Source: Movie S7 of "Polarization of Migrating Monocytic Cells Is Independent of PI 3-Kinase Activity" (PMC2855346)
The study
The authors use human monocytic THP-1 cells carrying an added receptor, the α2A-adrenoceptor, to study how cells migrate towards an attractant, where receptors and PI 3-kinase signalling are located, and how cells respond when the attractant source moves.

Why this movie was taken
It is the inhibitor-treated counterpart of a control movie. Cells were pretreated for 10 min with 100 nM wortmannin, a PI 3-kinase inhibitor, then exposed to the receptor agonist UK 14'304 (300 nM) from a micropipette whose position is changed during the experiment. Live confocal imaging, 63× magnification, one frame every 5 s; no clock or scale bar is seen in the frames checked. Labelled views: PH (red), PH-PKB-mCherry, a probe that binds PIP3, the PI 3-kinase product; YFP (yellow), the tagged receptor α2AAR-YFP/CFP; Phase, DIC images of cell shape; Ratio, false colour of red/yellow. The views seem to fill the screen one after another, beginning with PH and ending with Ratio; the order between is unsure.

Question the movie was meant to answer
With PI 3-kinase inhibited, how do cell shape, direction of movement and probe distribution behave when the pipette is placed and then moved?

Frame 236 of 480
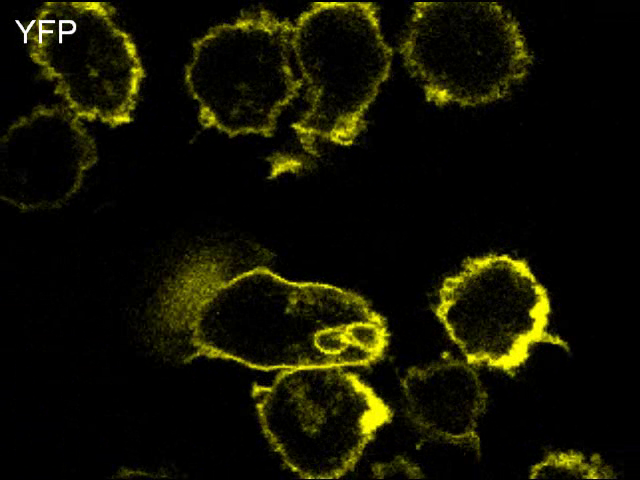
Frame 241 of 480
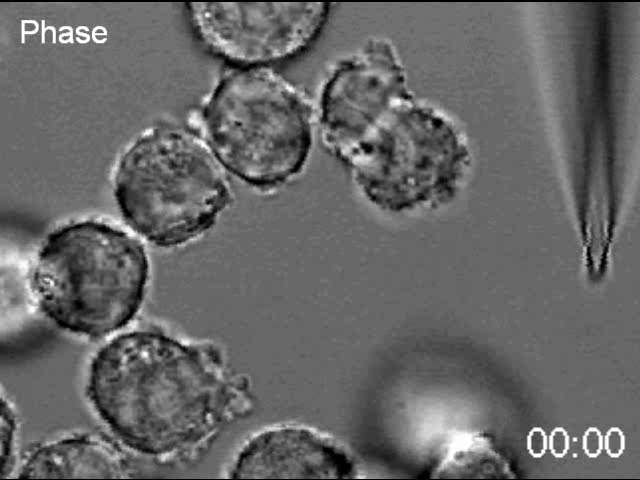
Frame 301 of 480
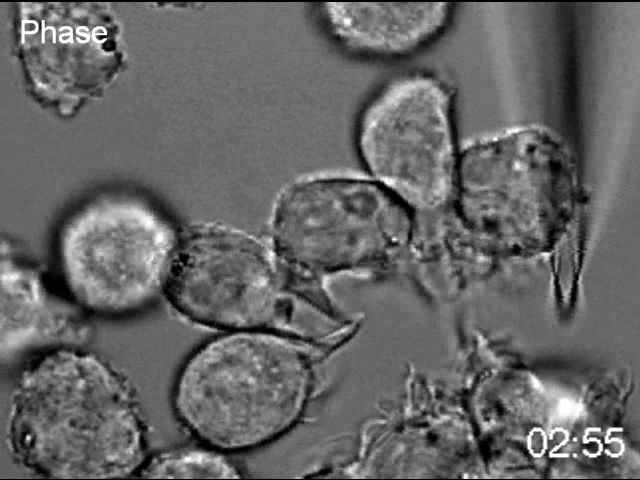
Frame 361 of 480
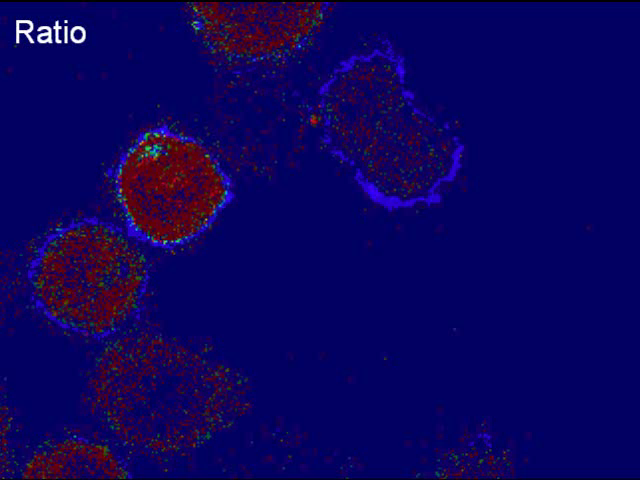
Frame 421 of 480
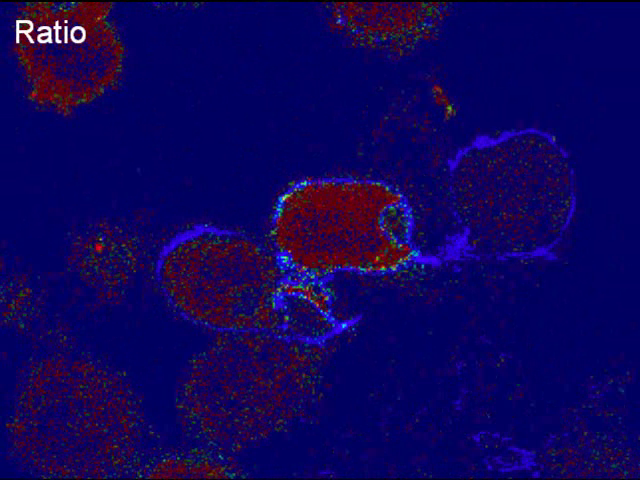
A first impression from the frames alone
Contact inhibition, not only chemotaxis, could have produced the reversal. Seen: around 03:05 the pipette sweep shoves the right-hand cell and the dim cell against the middle cell's active front. That front then collapses, and the new one forms on the opposite, contact-free side, which is also the pipette side. The left cell builds no new front; it is flanked by the middle cell, a lower neighbour and a rounded cell on its far side, so its freest edge is still the old gap. Known: in other migrating cells, contact at the front can collapse it and redirect protrusion to free membrane. Inference: one rule, 'lose the front on collision and rebuild where membrane is free', explains both the reversal and the failure. The source move and the collision happened together, so the movie does not separate them.

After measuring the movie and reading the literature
Pipette shove muddies one cell's reversal
In the only inhibitor-treated movie, the pipette shoved two cells onto the front of the one cell that then reversed; this confound is real, but a rule of fleeing contact towards free membrane fails for a neighbour, and one control cell reversed with no contact seen on its front.

The decisive test cannot be run: no wortmannin-treated cell in this paper's movies reverses without a collision, and none collides without a source move. What follows rests on one reversing cell of three followed in Movie S7 and one control cell in Movie S6.

The paper uses S7 to argue that monocytic cells can swap front for back without PI 3-kinase. The first reader saw that the pipette also caused a collision, and proposed that contact inhibition explains both the reversing cell and its non-reversing neighbour.

The collision is real. At 03:00-03:15 the pipette passes through the right-hand cell, bends it onto the middle cell and pushes a pale cell across it. Fig. 8B shows 02:40 and 05:45 and so skips it. Source move and shove coincide.

Three details change the story. The fronts had already met at about 02:05 and stayed active for nearly a minute. A side protrusion of the middle cell outlasted the shove, fading noisily by about 04:09. Neither excludes slow contact inhibition, since fly hemocytes take over two minutes from contact to retraction.

Third, geometry. The left cell's widest free edge was not the old gap. It faced upper left, almost straight at the pipette, and no front formed there. 'Rebuild where membrane is free' therefore fails in that one cell; so does 'follow the pipette'. For the middle cell the evidence points both ways: the new front began beside the left cell, 75-80 degrees from the middle of its free edge, but also 40-50 degrees from the pipette and nearly opposite the shoved right-hand cell. The right-hand cell's receptor-bright rim also lies on its free side, away from the pipette.

In S6, without inhibitor, the followed cell forms a new ruffle at about 03:50-04:05 with no other in-plane object nearer than 16 px; a neighbour reaches it later. A cell close to its old front means hidden contact cannot be ruled out.

I withdraw one argument from my first draft. Lower-right cells I called untouched are not clean: the main one is linked by a strand towards the upper ruffles, and my measurement there failed.

Seen: the shove, the timing, the angles. Untested: the cause. I put source-driven reversal at about 60%, a contact bias on top of it at 22%, contact alone at 12% and mechanical effects at 6%. The lasting point is a control problem in a published movie, not evidence for contact inhibition in monocytes.

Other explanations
1) Contact helped by biasing where or when the front reformed, the source move being the main drive: about 22%. For: onset almost opposite the right-hand cell. Delay does not exclude it: fly hemocytes take about 105 s from lamella contact to microtubule alignment plus about 32 s to retraction, and here about 125 s pass from contact at 02:05 to loss at 04:09. Against: front starts at the left-cell contact end of the free arc.
2) Contact inhibition alone, one rule for reversal and failure: about 12%. For: coincidence in time; angle; right-hand cell's bright rim on its free side. Against: left cell 1 of 1 does not use its widest free edge; S6 cell 1 of 1 reverses with no contact seen on its front.
3) Mechanical effect of the shove (pressing, detachment, flow): about 6%. For: 2 neighbours visibly displaced. Against: gradual, delayed loss.
4) Focus or stage artefact: not for the sweep or front onset, seen in PH, YFP and DIC; growth after PH frame 101 / YFP frame 221 crosses a stage shift and is not used quantitatively.

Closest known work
Nearest opened: PMC4398973 (passages read), Drosophila hemocytes: colliding lamellae retract together, then cells part. Same: macrophage-like cells, front lost after contact, delay over a minute. Differs: no moved attractant, no PI3K block, not human.
PMC2913244 (passages read), neural crest: contact lowers Rac there and favours the free edge, Sdf1 stabilises protrusions. Closest to contact plus attractant; N-cadherin dependent, another cell type.
PMC2855346 (source, opened): same reversal, attributed to source displacement.
PMC10553818 (abstract only): HL-60 reorientation under optogenetic PI3K control, no collisions.
Left as new: only the caution that this published wortmannin reversal coincided with a shove. No test of contact inhibition in THP-1 during gradient reversal was found, searching titles and abstracts of open papers only.

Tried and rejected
WITHDRAWN from my first draft: that 'untouched' lower-right cells lost their fronts too, implying a shared cause. Enlarged DIC shows a strand linking the main lower-right cell towards the upper ruffles at about 02:55-03:20, its rounding starts by 02:50-02:55, before the sweep, and beaded ruffles return by 03:40. My measurement there failed: top edge pinned at the crop limit y=320 and bright pixels flat at about 8,700-10,200. It is not evidence for either side.
Sudden drop at 03:05: not found.
Free-edge rule by contact-arc geometry: fails for the left cell, poor for the middle cell; arc edges depend on a 12 px threshold and the pale-cell segment leaks at frame 205.
S6 gaps at frames 210-216 are unusable: the mask merges with a neighbour (area about 37,000 px) or spreads.
S5 monocytes, dense look at the first source move: resolution and contacts too poor to score reversal.
Needed but impossible here: isolated wortmannin cells with a moved source; collision with an agonist-free pipette; repeated cells for statistics. S1-S4 not opened.

